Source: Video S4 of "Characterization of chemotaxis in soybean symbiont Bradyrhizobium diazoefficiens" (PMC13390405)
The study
The authors delete the three predicted cheA genes (chemotaxis histidine kinases) of the soil bacterium B. diazoefficiens USDA110, singly and in combination, and test what each does in chemotaxis and motility, using soft agar plates and single-cell tracking in liquid.

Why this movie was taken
It is one of five example movies, one per strain (wild type and four mutants), from the tracking of single cells in liquid. This one is the ΔcheA3 mutant. Green is SYTO9, a membrane-permeable nucleic acid dye that stains whole cells; flagella are not labelled. Single panel, confocal fluorescence at 30°C, about 17 frames per second according to the paper; no attractant gradient is mentioned for this movie. The legend says cells were in motility medium, the Methods say saline. The printed clock runs from 00:00 to 00:59, probably min:s, but it has no unit and the Methods mention 30 s recordings. The printed scale bar is 20 µm (the legend says 5 µm).

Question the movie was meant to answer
How, if at all, do individual ΔcheA3 cells move in liquid?

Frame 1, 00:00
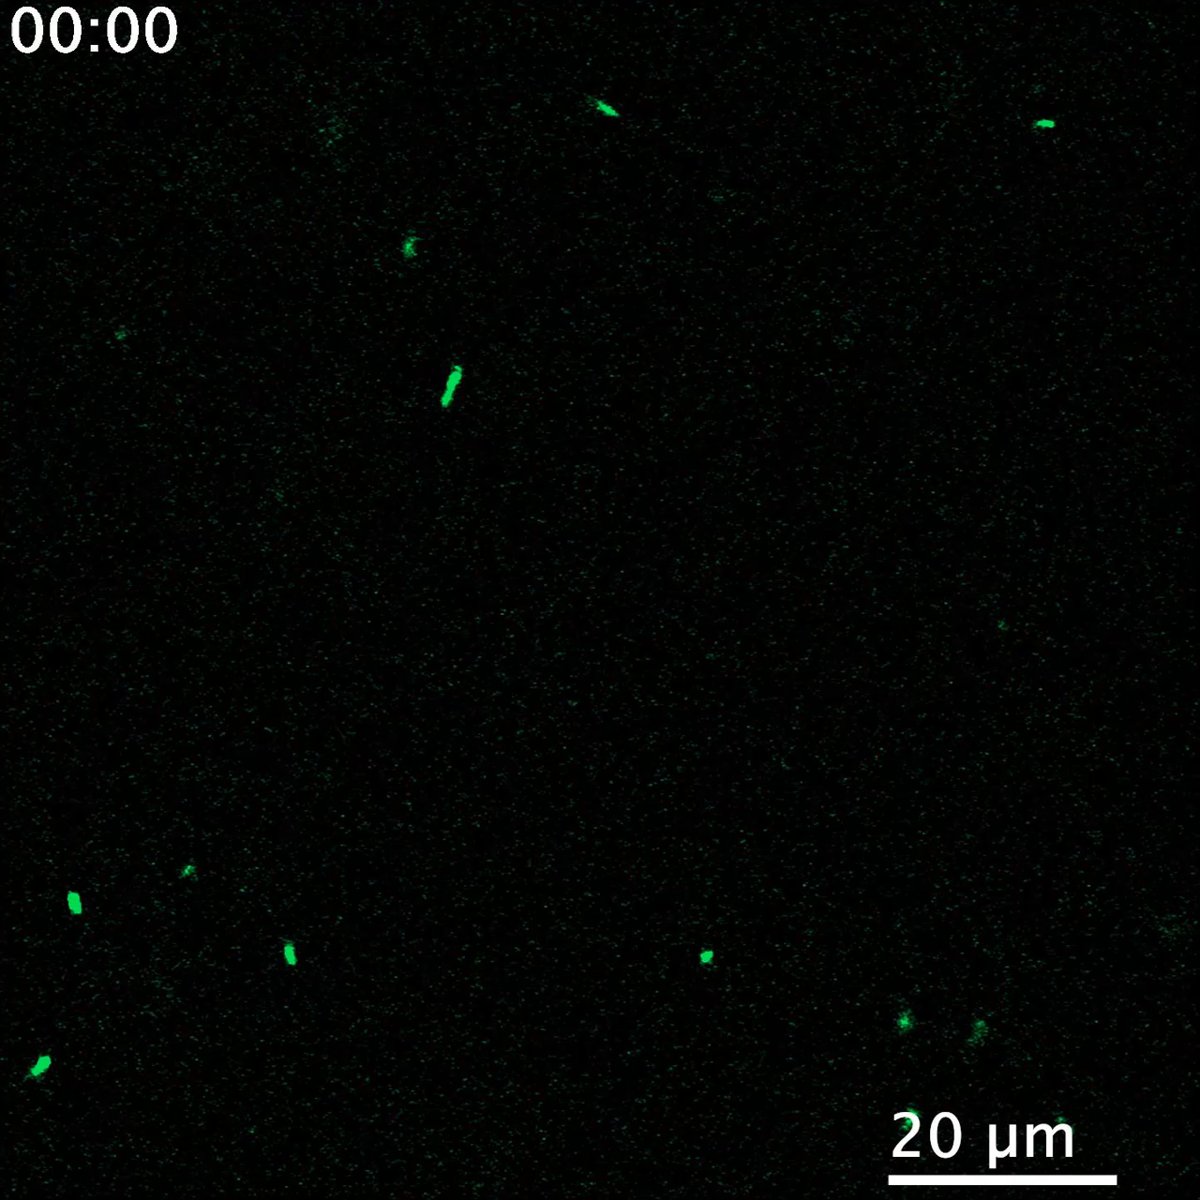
Each bright rod is a single *Bradyrhizobium diazoefficiens* cell, a soil bacterium that swims to reach soybean roots. In other work, this species has been shown to carry two flagellar systems, one thick subpolar flagellum and several thin lateral ones, both turned by rotary motors. Normally, chemoreceptor arrays control CheA autophosphorylation. CheA passes phosphate to CheY, which binds the motor and changes its rotation, so the cell turns or reverses. CheA therefore usually steers and does not power swimming. Losing one of three could leave propulsion intact but alter turning, or change little if the others cover for it. Without a stated gradient, the movie probes swimming itself, not attraction.

At this moment the ΔcheA3 cells are sparse and separate, about a dozen in view with no clumps, so each can move without contact. SYTO9 fills most as rods roughly 1–2 µm long by the printed bar. One, about 3.5 µm, may be a cell near division, or one stretched by moving during the scan. Short, compact profiles are probably tilted cells, and dim ones lie outside the focal plane, so the population occupies depth. A still frame cannot tell swimming from Brownian jiggling, drift or attachment; displacement along the cell's long axis would be the test.

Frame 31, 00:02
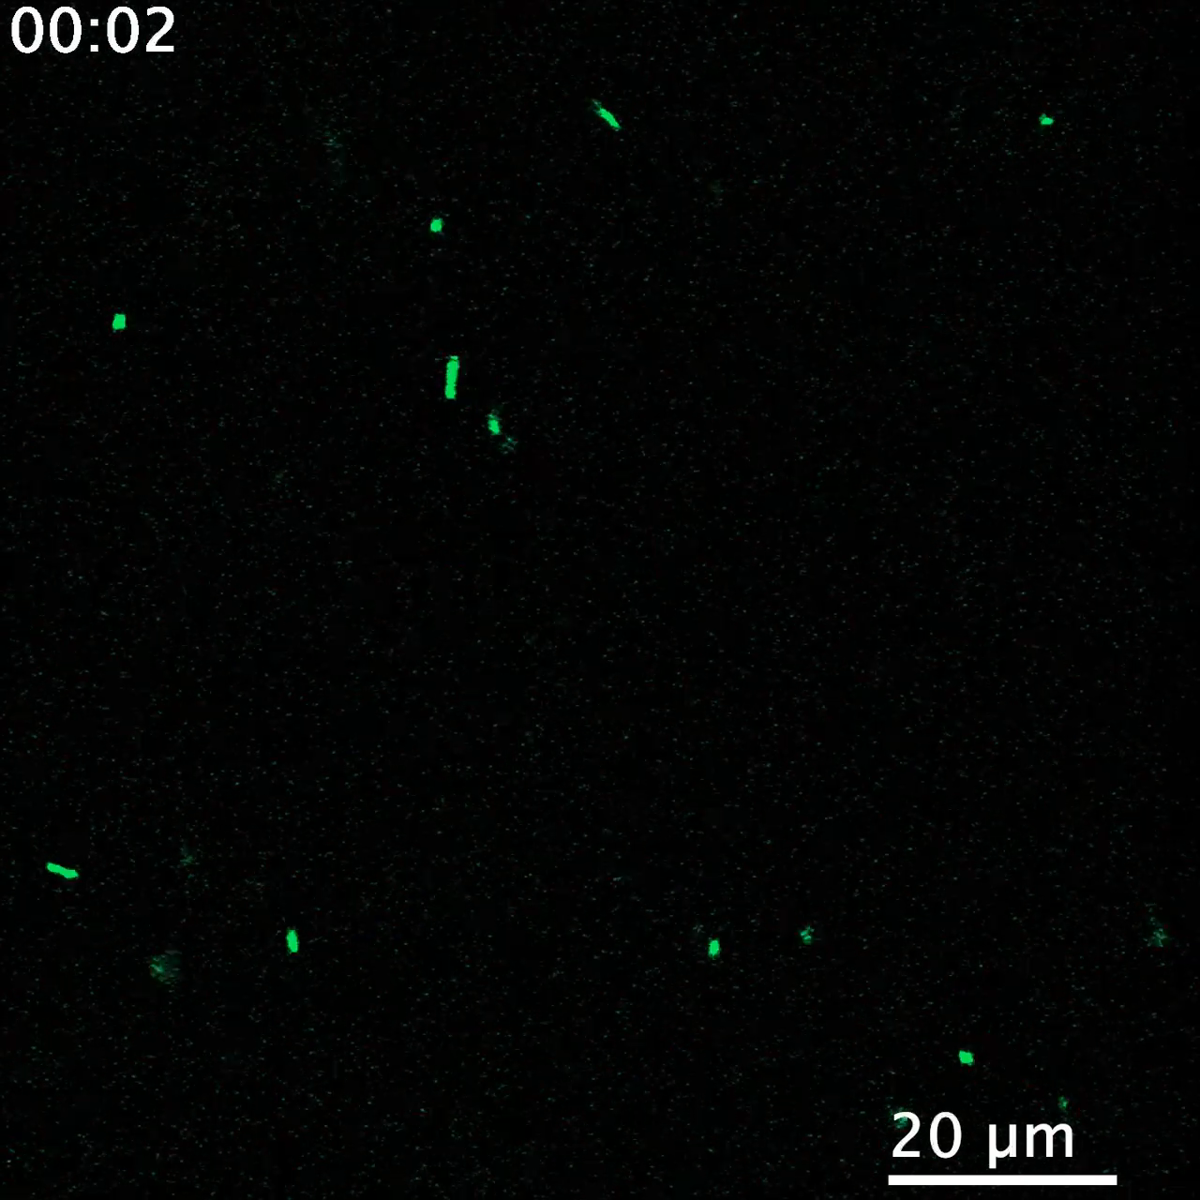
Over these two seconds most ΔcheA3 cells move only a little, at a scale thermal motion can explain, but one clearly swims. In the liquid above the scale bar a short cell climbs along a gently curved path, visible almost continuously for about 1.5 s and covering some 17 µm at 12-14 µm/s. Diffusion would carry it under 2 µm, so a flagellum must be driving it. Losing CheA3 has therefore not abolished propulsion.

The rods nearest the top and the one low in the middle stay within about 1 µm of their starting places, and others shift by roughly 3 µm; free rods this size would diffuse a micrometre or two. The cell near the left edge repeatedly swings its long axis through tens of degrees while advancing only about 3 µm. Rotational Brownian motion probably explains much of this, though a weakly turning flagellum or a loosely held pole could add to it. Its neighbour fades away, presumably out of focus.

The roughly 3.5 µm rod keeps its length throughout, so it is a truly long cell, not one stretched by the scan.

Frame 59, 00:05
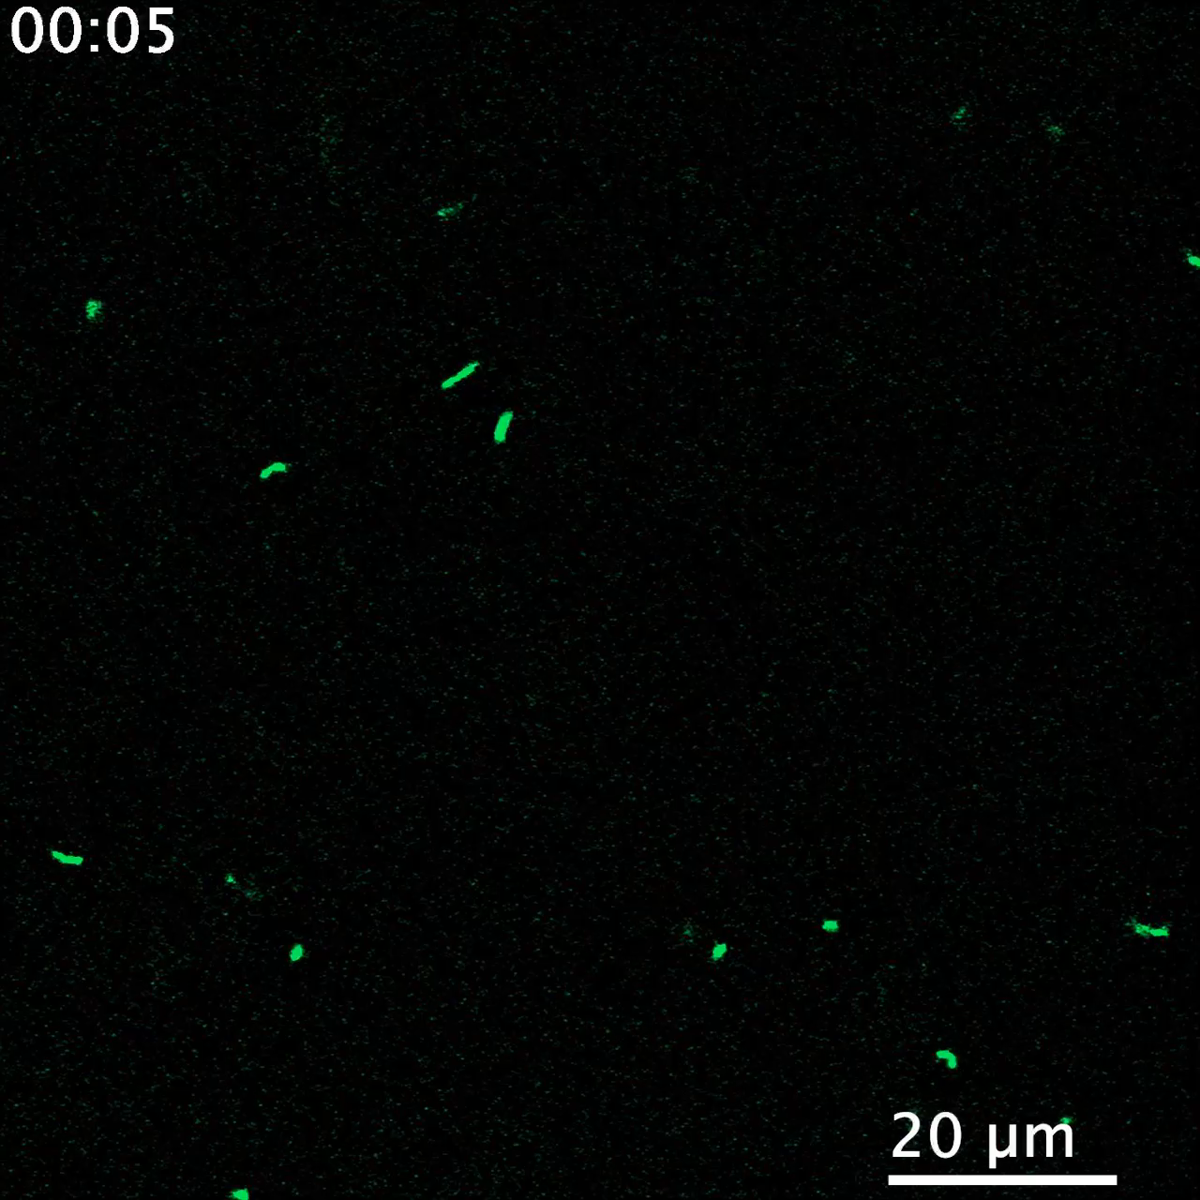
The ΔcheA3 cells split into a still majority and an occasional swimmer. Midway through these seconds one cell crosses the lower right, moving toward the middle in a nearly straight line. It covers about 13 µm in 0.7 s, near 20 µm/s, dimming and brightening as it passes through the focal plane. That is about fifteen times what diffusion allows in the time, so its flagellum is working.

The others mostly turn and diffuse. The long rod shows this best: it turns about 50° over roughly 3 s while its centre shifts by less than 1 µm. That is about what thermal rotation predicts for a rod this long, and because it pivots near its middle, it is unlikely to be tethered by one pole. Other cells shift about 0.5–2.5 µm in different directions, which argues against shared flow.

Cells also move through depth. The long rod's neighbour tilts into the focal plane and now shows its full length, while the rod near the top fades from focus. These slow cells may have idle flagella or none; the movie cannot tell which, or tie this to losing CheA3.

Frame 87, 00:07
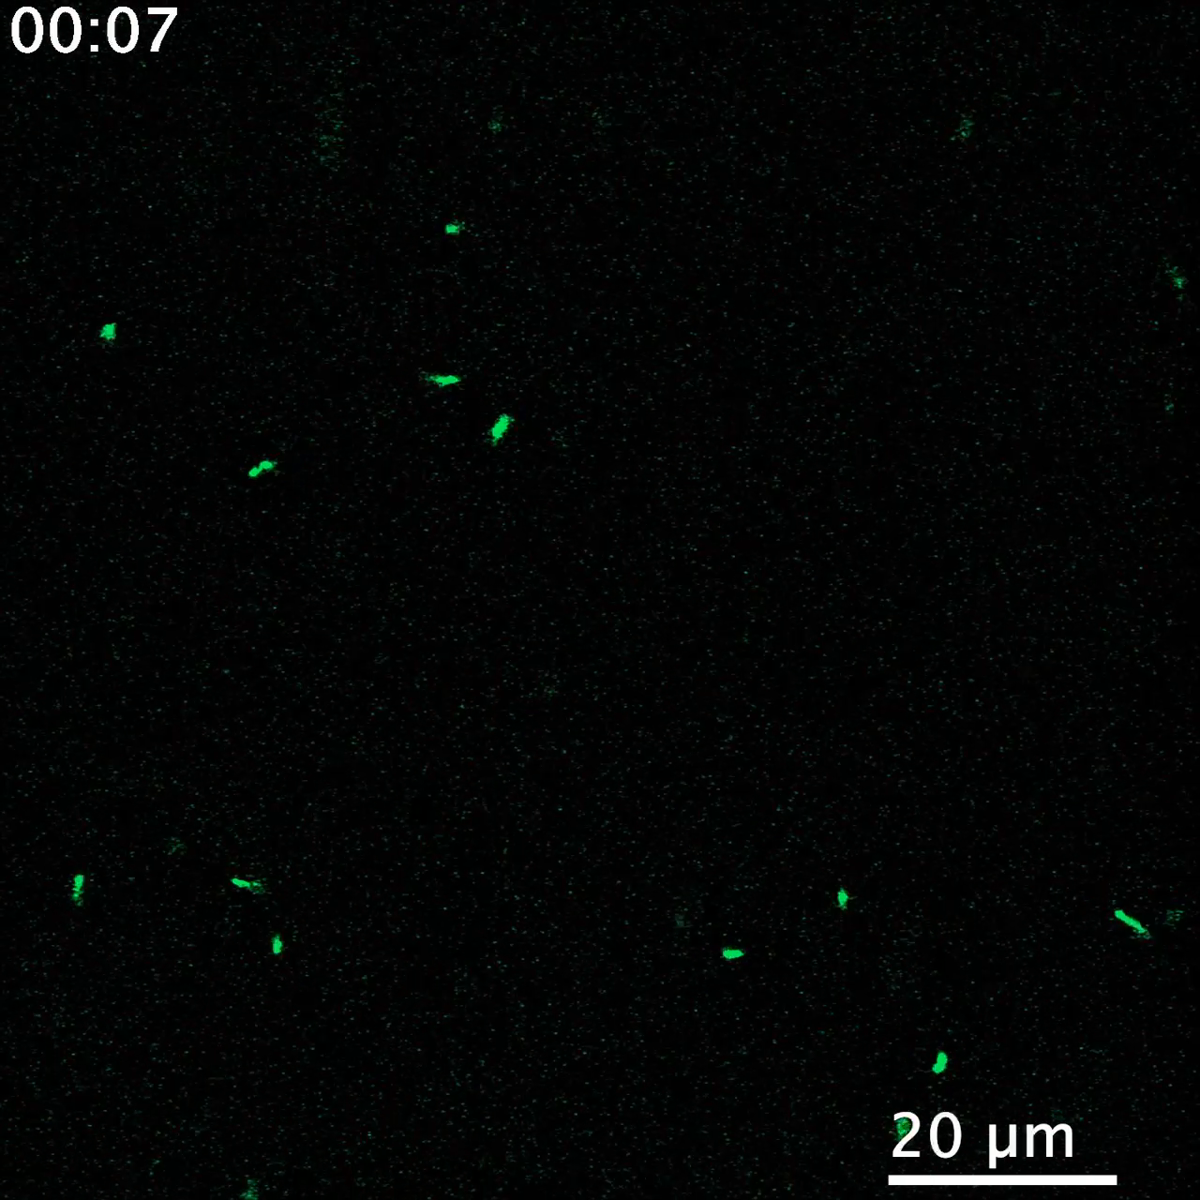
The ΔcheA3 cells that stay in view are still diffusing, and the numbers fit well. A dozen cells move about 0.2–2.8 µm over roughly 2 s, in mixed directions, with an r.m.s. near 1.7 µm. That gives about 0.36 µm²/s, close to what theory predicts for free, unpropelled rods of this size, so most are probably neither attached nor pushed by their flagella.

Rotation also takes cells through depth. The left-edge cell turns by about 80° and nearly fades before regaining focus, while one end of the long rod dims and its profile shortens as it tilts out of the focal plane.

One cell near the left edge becomes sharp and vanishes within about half a second, faster than its neighbours fade. It may be a swimmer, but no path links its sightings. Swimmers leave the plane quickly, so the followed cells over-represent slow ones.

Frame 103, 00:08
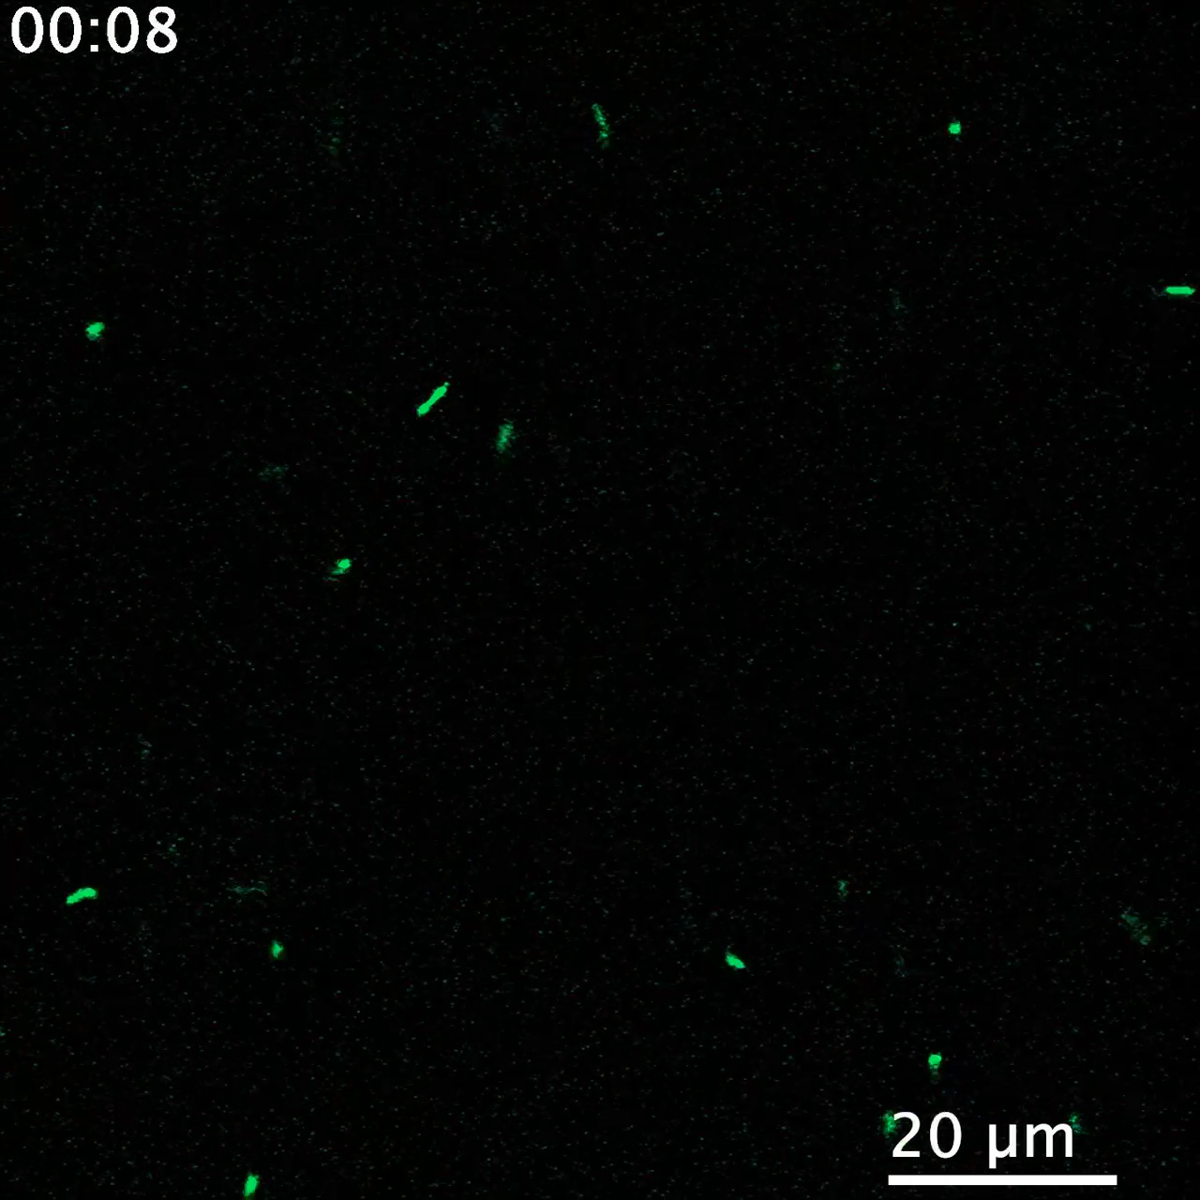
The ΔcheA3 cells are still drifting with thermal motion, and no run can be followed. Over about 1 s, nine cells shift roughly 0.4–2 µm, with an r.m.s. near 1 µm, as expected from the diffusion estimated earlier.

The population turns over mainly through depth. In the open liquid below the long rod, a cell begins as faint haze and sharpens almost in place, as does the rod at the right edge while it swings level. The cell above the long rod fades without travelling. Such slow arrivals need no propulsion, so a new cell is not by itself evidence of a swimmer. The long rod tilts back into the plane, regaining about 3.7 µm, which supports the earlier reading that its shortening was tilt.

The left-edge cell turns by about 60–70° within a fraction of a second, about its middle. That is quick for thermal rotation, so weak flagellar activity is possible but unproven.

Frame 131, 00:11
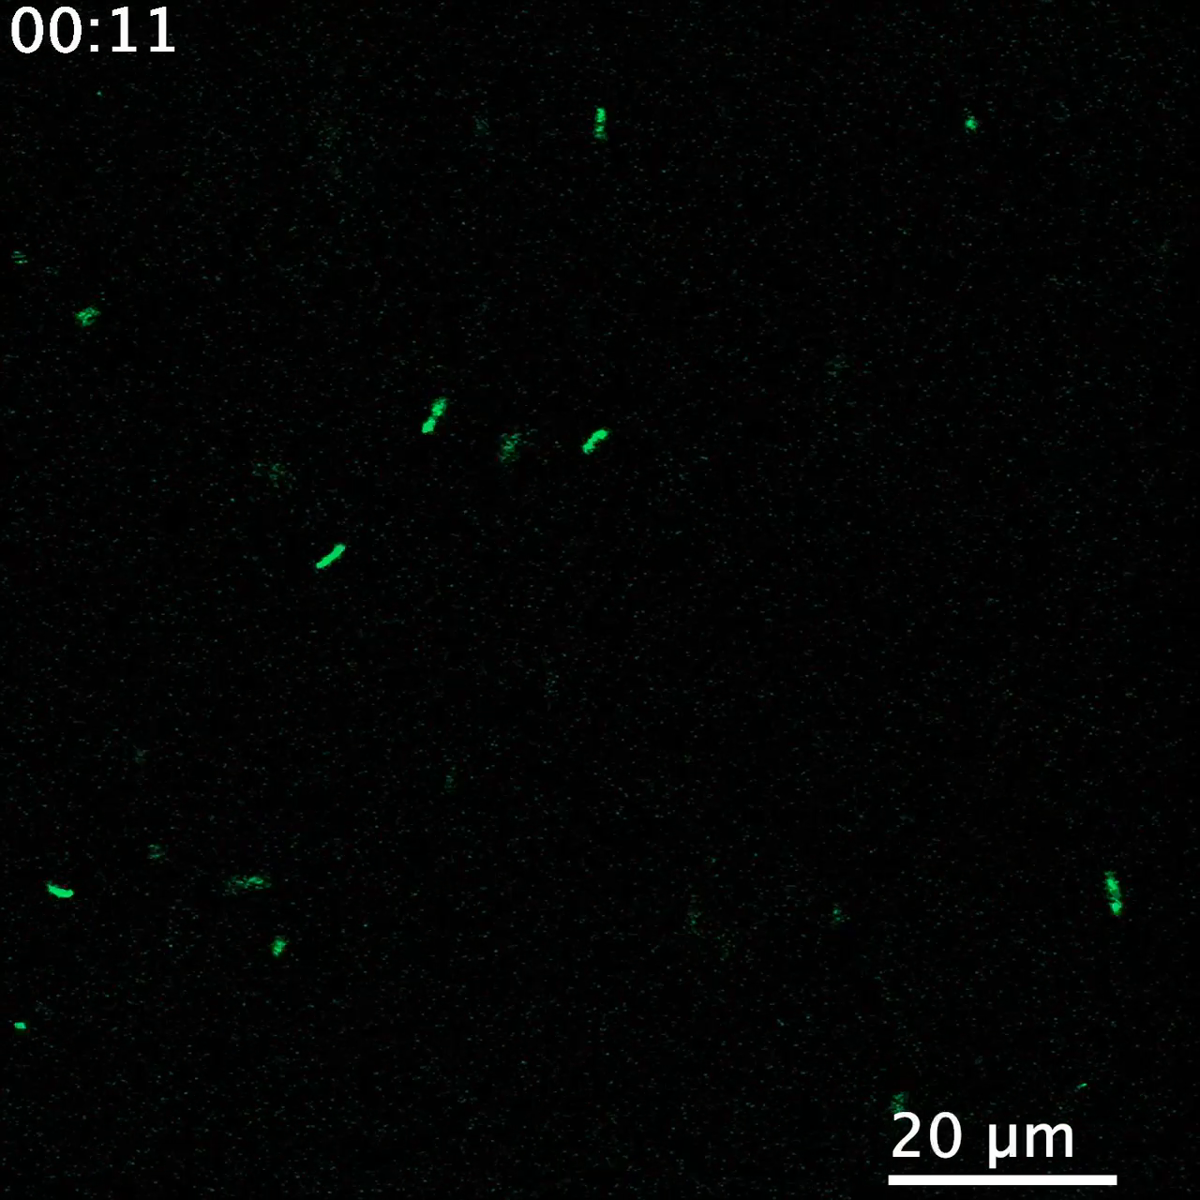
Three ΔcheA3 cells now swim in quick succession, each seen in several consecutive frames. The first crosses the upper right, passes a nearly motionless cell and leaves through the top, covering about 26 µm in under a second, near 31 µm/s. As it goes, a second enters from the right edge and exits at the top at about 24 µm/s, its rod lying along its path as expected for a flagellum pushing on the long axis. The third runs along the left edge at about 26 µm/s. The routes differ, so flow cannot be carrying them. In other work, wild-type cells of this species run at about 29 µm/s (PMC4823718), so these mutants lack little in speed.

Most other cells still spread as unpropelled rods would, about 0.1–3.3 µm over roughly 2–3 s. Several apparent arrivals are again cells entering focus: the bright rod beside the long cell's neighbour begins as haze and sharpens almost in place.

The long cell levels, then swings back by roughly 50° within a second. That is fast for a rod this long, but tilting can exaggerate the angle, so flagellar rotation is not established.

